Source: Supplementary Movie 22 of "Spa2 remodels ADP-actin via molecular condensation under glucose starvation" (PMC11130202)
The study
The authors ask how Spa2, a budding yeast polarisome scaffold protein, acts on actin in different nucleotide states, using live yeast and purified proteins. This movie is a purified-protein assay with no cells.

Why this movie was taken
It tests a Spa2 fragment, residues 281-535, and an engineered version with a trimerization coiled-coil motif added to raise its valency. Actin monomers loaded with ATP (rabbit muscle actin; by the methods 0.5 µM, 10% Oregon Green 488-labelled and 0.5% biotin-labelled) polymerize on a streptavidin-coated coverslip and are imaged by TIRF microscopy. Grey signal is labelled actin; Spa2 is not separately shown. Three panels, left to right: ATP-actin alone, plus Spa2(281-535), plus Spa2(281-535)-trimer (label "tri"). Spa2 concentration is not stated for this movie. The printed clock (min:s) runs from 00:00 to 10:00, with frames 5 s apart. The length of the white scale bar is not stated for this movie.

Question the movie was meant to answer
Does either form of the Spa2 fragment affect the number of filaments formed from ATP-actin, or how they grow, compared with actin alone?

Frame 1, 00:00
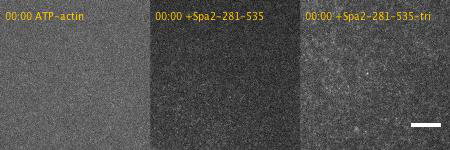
Purified ATP-actin monomers are at the start of assembly, and no filament is visible in any of the three reactions. In other work, spontaneous nucleation is the slow step, because actin dimers and trimers usually fall apart before they become stable seeds. Once a seed survives, it elongates mainly from its barbed end. At 0.5 µM, actin is above the usual barbed-end critical concentration, so seeds should grow, though few should form unaided. The sparse biotinylated subunits tether filaments to streptavidin, within the thin layer that TIRF illuminates.

Spa2 is a polarisome scaffold, which in yeast helps organize formin-driven actin assembly at growth sites. Here no formin is listed, so the test is whether residues 281-535 alone change filament number or growth, and whether trimerization, by bringing several actin-binding sites together, strengthens any effect. More nucleation would give more filaments; a change in elongation would alter how fast each one lengthens.

Actin alone gives only diffuse monomer haze, and the Spa2(281-535) reaction is nearly as featureless. The trimer reaction already has scattered faint puncta, which could be small actin oligomers, actin clustered by the trimer, or surface-adsorbed actin. Only later elongation can show whether they are seeds; differences in overall brightness between panels may reflect contrast settings.

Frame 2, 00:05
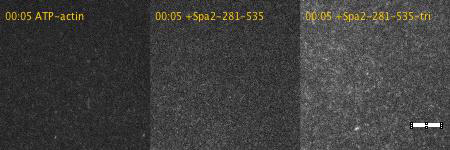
Assembly is still in the nucleation phase, and no clear filament has grown in any reaction. At 0.5 µM, known rate constants predict about four or five subunits per second at a free barbed end, or roughly 60 nm in 5 s. That is below optical resolution, so a new seed would still look like a dot.

Actin alone now shows a few faint specks, perhaps small oligomers or short filaments that landed on the streptavidin. They become visible as the haze drops sharply, probably through a focus or illumination adjustment, since polymerization could not use up the monomer so quickly. Their appearance therefore does not show a burst of nucleation.

Actin with Spa2(281-535) is essentially unchanged. In the trimer reaction, several puncta persist and one that was already faintly present is brighter and slightly elongated. It could be a tethered seed or a cluster gathering actin, but with the background also brighter, one frame cannot separate growth from better focus.

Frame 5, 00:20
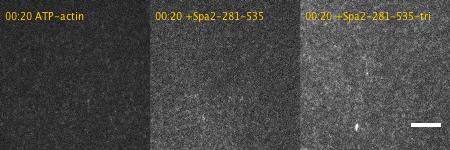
The trimer reaction now holds one convincing short filament candidate. The elongated actin particle lay crosswise until 00:10, then by 00:15 had swung to nearly a right angle while staying in place, and it is brighter. This suits a short, stiff filament held at one biotin-streptavidin tether and pivoting by thermal motion, more than a shapeless surface deposit, though a small actin-trimer cluster remains possible. A free barbed end should add only about 0.2 µm in 15 s, so the brightening may partly reflect the particle lying closer to the glass. A second, dimmer punctum stays fixed without lengthening.

In actin alone, one compact speck that was steady until 00:15 is fading at 00:20, perhaps a brief landing or an unstable oligomer. A fainter, drawn-out particle has kept its site since 00:05, and another faint speck also stays put, so actin without Spa2 holds possible seeds too. Spa2(281-535) shows a faint spot only at 00:20, too brief to call a seed. One particle cannot yet establish that trimerization promotes nucleation.

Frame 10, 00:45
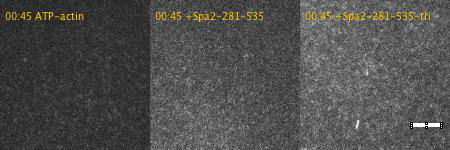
In the trimer reaction, actin is now elongating from a stable seed. The bright particle, still held at the same site, has changed from a stubby spot into a thinner, clearly longer rod, with the gain most obvious between 00:35 and 00:45. A compact actin-trimer cluster would not be expected to become rod-shaped, so a filament is now the better reading. Known rate constants predict only about 0.3 µm of barbed-end growth in 25 s, so this small extension needs no acceleration by Spa2.

The second punctum, which earlier looked static, also appears slightly drawn out at 00:40 and 00:45, so it may be a seed that has only just become resolvable. Actin alone keeps its faint drawn-out particle at one site without lengthening, and its compact speck, most distinct from 00:35, also stays put. Actin with Spa2(281-535) shows only weak spots. Seeds therefore persist with and without the trimer, and a single elongating filament is too few to say that the trimer helps.

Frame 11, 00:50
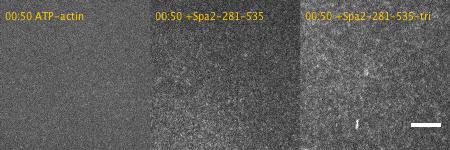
No new filament appears in these 5 s, and the trimer reaction still holds the only convincing one. Its actin rod remains at the same site with about the same length and now stands slightly more upright, as expected of a short filament pivoting on a tether. A free barbed end should add only about 60 nm in this time, so the lack of visible growth does not mean elongation has stalled. The second actin particle in that reaction is again a diffuse spot, which weakens my earlier suggestion that it was becoming a rod.

In actin alone, the drawn-out particle and the compact speck both vanish in this one step, as the whole field returns to the brighter, even haze it had at 00:00. Losing every fixed particle together points to a changed focal plane, illumination or field rather than depolymerization. The particles seen there from 00:05 to 00:45 therefore cannot be followed further or counted against the other reactions. Actin with Spa2(281-535) keeps one weak spot in nearly the same place without lengthening. It may be a tethered oligomer or adsorbed actin, and is not yet evidence of nucleation.

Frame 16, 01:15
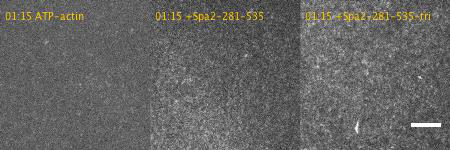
The trimer reaction now has a second candidate seed, while its established actin filament keeps lengthening slowly. That filament extends mostly at its lower end, with the upper end nearly in place, as expected if one end (probably the barbed end) does most of the growing, although pivoting could contribute. By 01:15 it looks kinked. Filaments this short are normally stiff, so the bend may reflect motion during the exposure, a second attachment, or two joined filaments.

The new actin particle stays at one site from 01:05, after a slightly elongated one appeared nearby at 01:00. It may have nucleated in solution and then been caught by biotin-streptavidin, since growth from a monomer in 5 s would be too slow to make it visible.

Actin alone gains candidate seeds at the same time: two faint specks hold fixed sites from about 00:55 to 01:00, and by 01:15 they are roughly as distinct as the trimer's new particle. Actin with Spa2(281-535) keeps its weak spot, fluctuating in brightness without clear lengthening, so tethered oligomer and adsorbed actin both remain possible. The trimer's only lead is one resolvable filament, which is too little to credit to nucleation.

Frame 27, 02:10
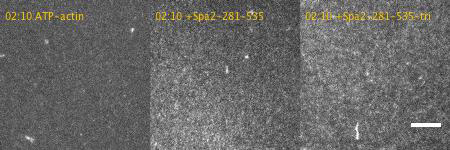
Stable actin particles are now accumulating without Spa2, so spontaneous nucleation is under way there too. In actin alone, the two fixed specks have become about two to four times as distinct since 01:15, and a third holds at the edge from 01:45. Steady brightening at one site suits a tethered oligomer gathering subunits below the resolution limit, although none has become a rod. A short rod present by 02:05 but not at 02:00 probably grew in solution before biotin-streptavidin caught it, since 5 s allows only about 60 nm of growth.

Actin with Spa2(281-535) behaves similarly: its long-lived spot is brighter, so a tethered seed is now likelier, and a short rod has landed nearby by 02:10.

The trimer reaction's filament keeps lengthening, mainly at its lower end, while its shape alternates between curved and nearly straight, which favours a moving, partly tethered filament over a fixed joint. Its second candidate seed stays at the same site but has not lengthened, so it may be a blocked seed or adsorbed actin. With rods now also present in the other two reactions, nothing points to trimer-driven nucleation.

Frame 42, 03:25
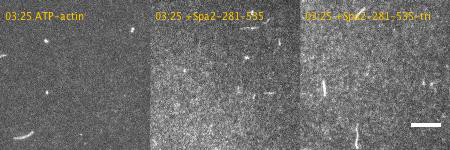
Actin is now moving from scattered seeds to visible filaments in all three reactions, and Spa2(281-535) has gained the most. Around five short filaments lie there at 03:25, some persisting since about 02:35 to 02:50, which hints at more nucleation. Better surface capture or local variation could also explain it, because this is one small field. One of them looks much shorter at 03:25 than at 03:10, more likely tilting out of the TIRF layer or detaching than depolymerizing. The fragment's brightest spot still has not lengthened, which weakens the tethered-seed reading.

Actin alone elongates its captured rod to about twice its 02:20 length, and the filament now bends. The trimer's first filament grows by a comparable or smaller amount, though it is nearing the field edge, so no acceleration is evident. The trimer gained a second filament by 02:20 and a third between 03:10 and 03:25. Both arrived already long, so they probably grew in solution before tethering. Their arrival time is not their nucleation time.

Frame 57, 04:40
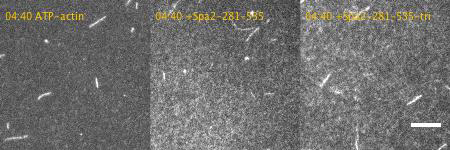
Capture and elongation now proceed in all three reactions, and actin alone has caught up. It holds about half a dozen filaments or short rods, so my 03:25 hint of extra nucleation with Spa2(281-535) is weakened. A compact actin particle that first settled at 03:25 becomes a pivoting stub by 03:40 and a short, curved filament by 04:40, showing that a tethered seed can elongate in place. The two older specks stay compact, so they may be blocked or non-filamentous actin. Another filament is visible at 03:40 and 03:50 but gone by 04:00, probably detached, so surface counts also depend on tether stability.

With Spa2(281-535), two actin segments meet at one point, and one swings to form a sharp V. Single filaments are too stiff for such a fold, so two joined or overlapping filaments are likelier.

In the trimer reaction, the filament caught at 03:15 loses about half its visible length between 03:50 and 04:00, just as a faint short piece appears beside it. It may have broken, lifted partly off the glass, or been replaced; depolymerization would be too slow. A further filament is captured at 04:05, already long, and adds little by 04:40. No acceleration is evident.

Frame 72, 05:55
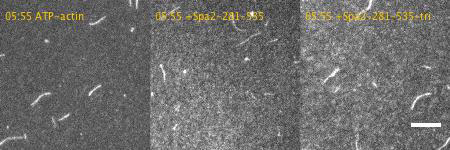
Elongation from existing filaments now dominates in all three reactions, at broadly similar rates. The curved filament in actin alone grows to about one and a half times its 04:40 length. The short rod with Spa2(281-535) roughly doubles, but it started shorter, so the added length is similar. The trimer's two main filaments also gain comparable lengths, so neither protein visibly speeds or blocks growth.

With Spa2(281-535), the V opens after 05:30 and its straight arm reorients away from the curved one. This supports two separate actin filaments that touched, rather than one folded filament. Its brightest spots remain compact.

The trimer reaction catches several short rods from 05:10, but the two nearest its top are gone by 05:55, so landing alone does not secure a filament. One trimer filament is brighter along its upper part from 05:20 onward. That is its growing end, while the older, fixed end dims, so freshly added, unbleached subunits explain the contrast better than a second filament lying alongside; the bright part is no brighter than neighbouring single filaments. Actin alone also gains short rods, so the counts still show no clear nucleation advantage.

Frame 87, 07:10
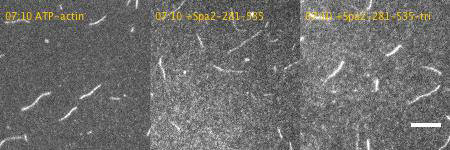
Polarized elongation dominates this interval, at similar rates in all three reactions. In actin alone, the curved filament and its neighbour extend at one end while the opposite end stays nearly in place, the growing one probably being the barbed end. Long filaments with Spa2(281-535) and with the trimer add comparable lengths, so neither protein visibly changes growth.

With Spa2(281-535), a filament captured at 06:10 first crosses the long one, lies alongside it at 06:20, slides nearly end to end by 06:30, then swings away by 06:55. The two had therefore only touched, without lasting annealing or crosslinking.

In the trimer reaction, a small actin rod pivots, then lengthens at its site, another sign that tethered seeds can grow. The older filament now runs from a bright growing tip to a dim, fixed tail. Another filament, caught by 07:00 and rotating, is as bright as that tip, so the tip need not be a bundle. Old ends of other trimer filaments dim in the same way, which suits photobleaching of subunits incorporated earlier, with new ones drawn from the unbleached pool. Filament numbers still show no clear nucleation advantage.

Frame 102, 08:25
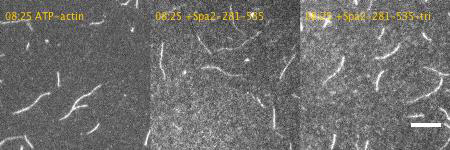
Filaments keep elongating from one end in all three reactions, and similar gains in several of them argue against Spa2 acceleration. In actin alone, two neighbours lengthen from facing ends, slide past each other and touch by 08:10. Their growing ends, probably barbed, point in opposite directions, and the resulting Y is two filaments meeting, not branching, since no Arp2/3 complex is listed. A small tethered rod below them also lengthens in place.

With Spa2(281-535), two filaments likewise grow until they meet, while an already long one is captured after 08:10.

In the trimer reaction, a small rod becomes a curved filament, and its neighbour extends mainly at one end. The older filament gains less, and its brightness still falls from the growing tip to the fixed tail, which keeps dimming; this marks the order in which subunits were added better than it suggests bundling. A rod caught near another filament's end at 08:00 has swung away by 08:25, showing contact without lasting annealing or crosslinking. More short rods are captured here, but with comparable numbers elsewhere, the trimer still shows no clear nucleation advantage.

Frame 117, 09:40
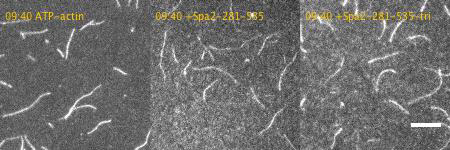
All three reactions now gain filaments mainly by capturing ones already assembled in solution, while tethered filaments keep elongating at similar rates. In actin alone, a small rod is caught by 09:00, a much longer filament lies across it by 09:30, and by 09:40 the two have pivoted apart, so their T was contact, not branching. A further long filament lands by 09:40, and an earlier rod leaves after 08:35.

With Spa2(281-535), several filaments are captured from 08:30 and the field becomes crowded, but actin alone also gains many, so a nucleation advantage remains unproven. A lower filament there, the trimer's small curved rod and the curved filament without Spa2 add comparable lengths, so acceleration is still not evident.

The trimer's rod bends into a hook as it grows, probably because new tethers trap its fluctuating shape. The growing tip of its largest curved filament reaches a separate filament by 08:50, and the two cross. The older trimer filament has dimmed along its whole length without clear lengthening, the tail remaining dimmest. Old parts of neighbouring filaments dim too, so photobleaching is the likeliest reason, although some lifting off the surface could add to it.

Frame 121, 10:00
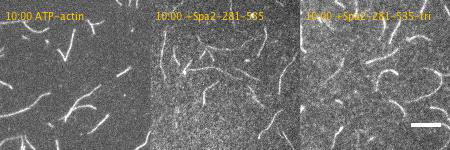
Thermal motion of tethered filaments outweighs growth in these last 20 s, as expected when a free barbed end should add only about 0.25 µm. In actin alone, a rod swings through upright to the opposite tilt, another straightens and a longer filament bows into an arc, each staying near its site. The small rod and long filament that had separated now meet at their tips in a V, so contacts between neighbours form and break repeatedly.

With Spa2(281-535), a newly captured filament meets the end of a long curved one, so the two look continuous at 09:55. They appear as separate, overlapping strands by 10:00, so annealing is not shown. In the trimer reaction, a short rod pivots in place, while one near the edge changes both place and angle, either loosely held or successive rods landing. The tip of the largest filament swings from crossing a separate neighbour to lying along it, and this overlap is the brightest stretch there.

By 10:00, all three reactions hold broadly similar numbers of filaments. Neither form therefore visibly promotes nucleation or alters elongation here, though one small field cannot exclude modest effects, and weak binding to ATP-actin would not be seen.

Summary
Purified ATP-actin assembles by slow nucleation, followed by elongation mainly at the barbed end; biotin-streptavidin tethers hold filaments in the TIRF layer. At 00:00 no filament is visible. The trimer reaction shows the first convincing one, whose stubby particle becomes a rod by 00:45. Without Spa2, fixed specks are present from about 01:00 and brighten by 02:10, and by 03:25 all three reactions contain short filaments. Some seeds lengthen in place, while many filaments arrive already long, having probably grown in solution.

From about 04:40 to 08:25, filaments lengthen at broadly similar rates, several mostly from one end, probably the barbed end. V, Y and T shapes are best read as contacts: some opened or slid apart, one re-formed, and no branching factor is listed. From about 08:25, capture adds many filaments to each reaction, while flexible, partly tethered ones pivot, bow or hook. By 10:00 the three fields hold broadly similar numbers, with visible bends in each reaction.

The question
Neither Spa2(281-535) nor its trimer visibly changes how many ATP-actin filaments form or how they grow. The movie answers this partly. The trimer's early lead at 00:45 rests on one filament, at a time when the actin-alone view is not comparable (00:05 to 00:45), and is gone by 03:25; a possible Spa2(281-535) excess at 03:25 is gone by 04:40. At 07:10 and 10:00 all three reactions have comparable numbers. Traced filaments lengthen by roughly 0.3 scale-bar lengths per minute in actin alone (0.28 to 0.35, five filaments), 0.24 to 0.37 with the fragment (four) and 0.19 to 0.32 with the trimer (eight). Nothing is accelerated; the slightly lower trimer values may come from old ends fading below detection. One small field per condition, no stated Spa2 concentration, and counts mixing nucleation with capture leave modest effects open. The paper's companion movie of ADP-actin shows that this kind of assay can detect an effect: by 02:20 about 8 filaments or particles are visible in actin alone, against about 33 with the fragment and 43 with the trimer. The lack of effect here therefore suggests that the activity depends on the nucleotide, although actin concentration also differs between such assays. This movie cannot show whether Spa2 binds ATP-actin without affecting assembly.

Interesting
1. Some compact actin spots persist without lengthening, with and without Spa2 (03:25 to 10:00). Two in actin alone brighten from about 01:00, level off by about 03:15 and never become rods. They may be aggregates or blocked seeds; I am confident they persist, but unsure what they are. With Spa2(281-535), filament ends meet at one such spot by 10:00, perhaps by chance. Labelled phalloidin, fresh gel-filtered actin and two-colour imaging of Spa2 would help.

2. Trimer filaments run from a bright growing tip to a dim, fixed tail (07:10). The old ends of two fall to roughly a third of their early brightness in about 5 min, while new growth is as bright as freshly captured single filaments. Photobleaching of older subunits is the likeliest cause, so the gradient records filament polarity; my confidence is moderate, because lifting off the surface could contribute. Old ends fade less in the other reactions, perhaps from a different light dose. Bundling is not needed to explain it: the trimer gives thick bundles in the paper's ADP-actin movie, but not in its longer ATP-actin movie. Imaging the trimer reaction at several light doses, or with labelled trimer, would test this.

3. A trimer-reaction filament bends into a hook as it grows (09:40 to 10:00). Successive tethers probably trap its thermal bends, though Spa2 might add attachments; confidence is moderate for tethering and low for Spa2. Varying biotin density and comparing curvature across all conditions would separate these.

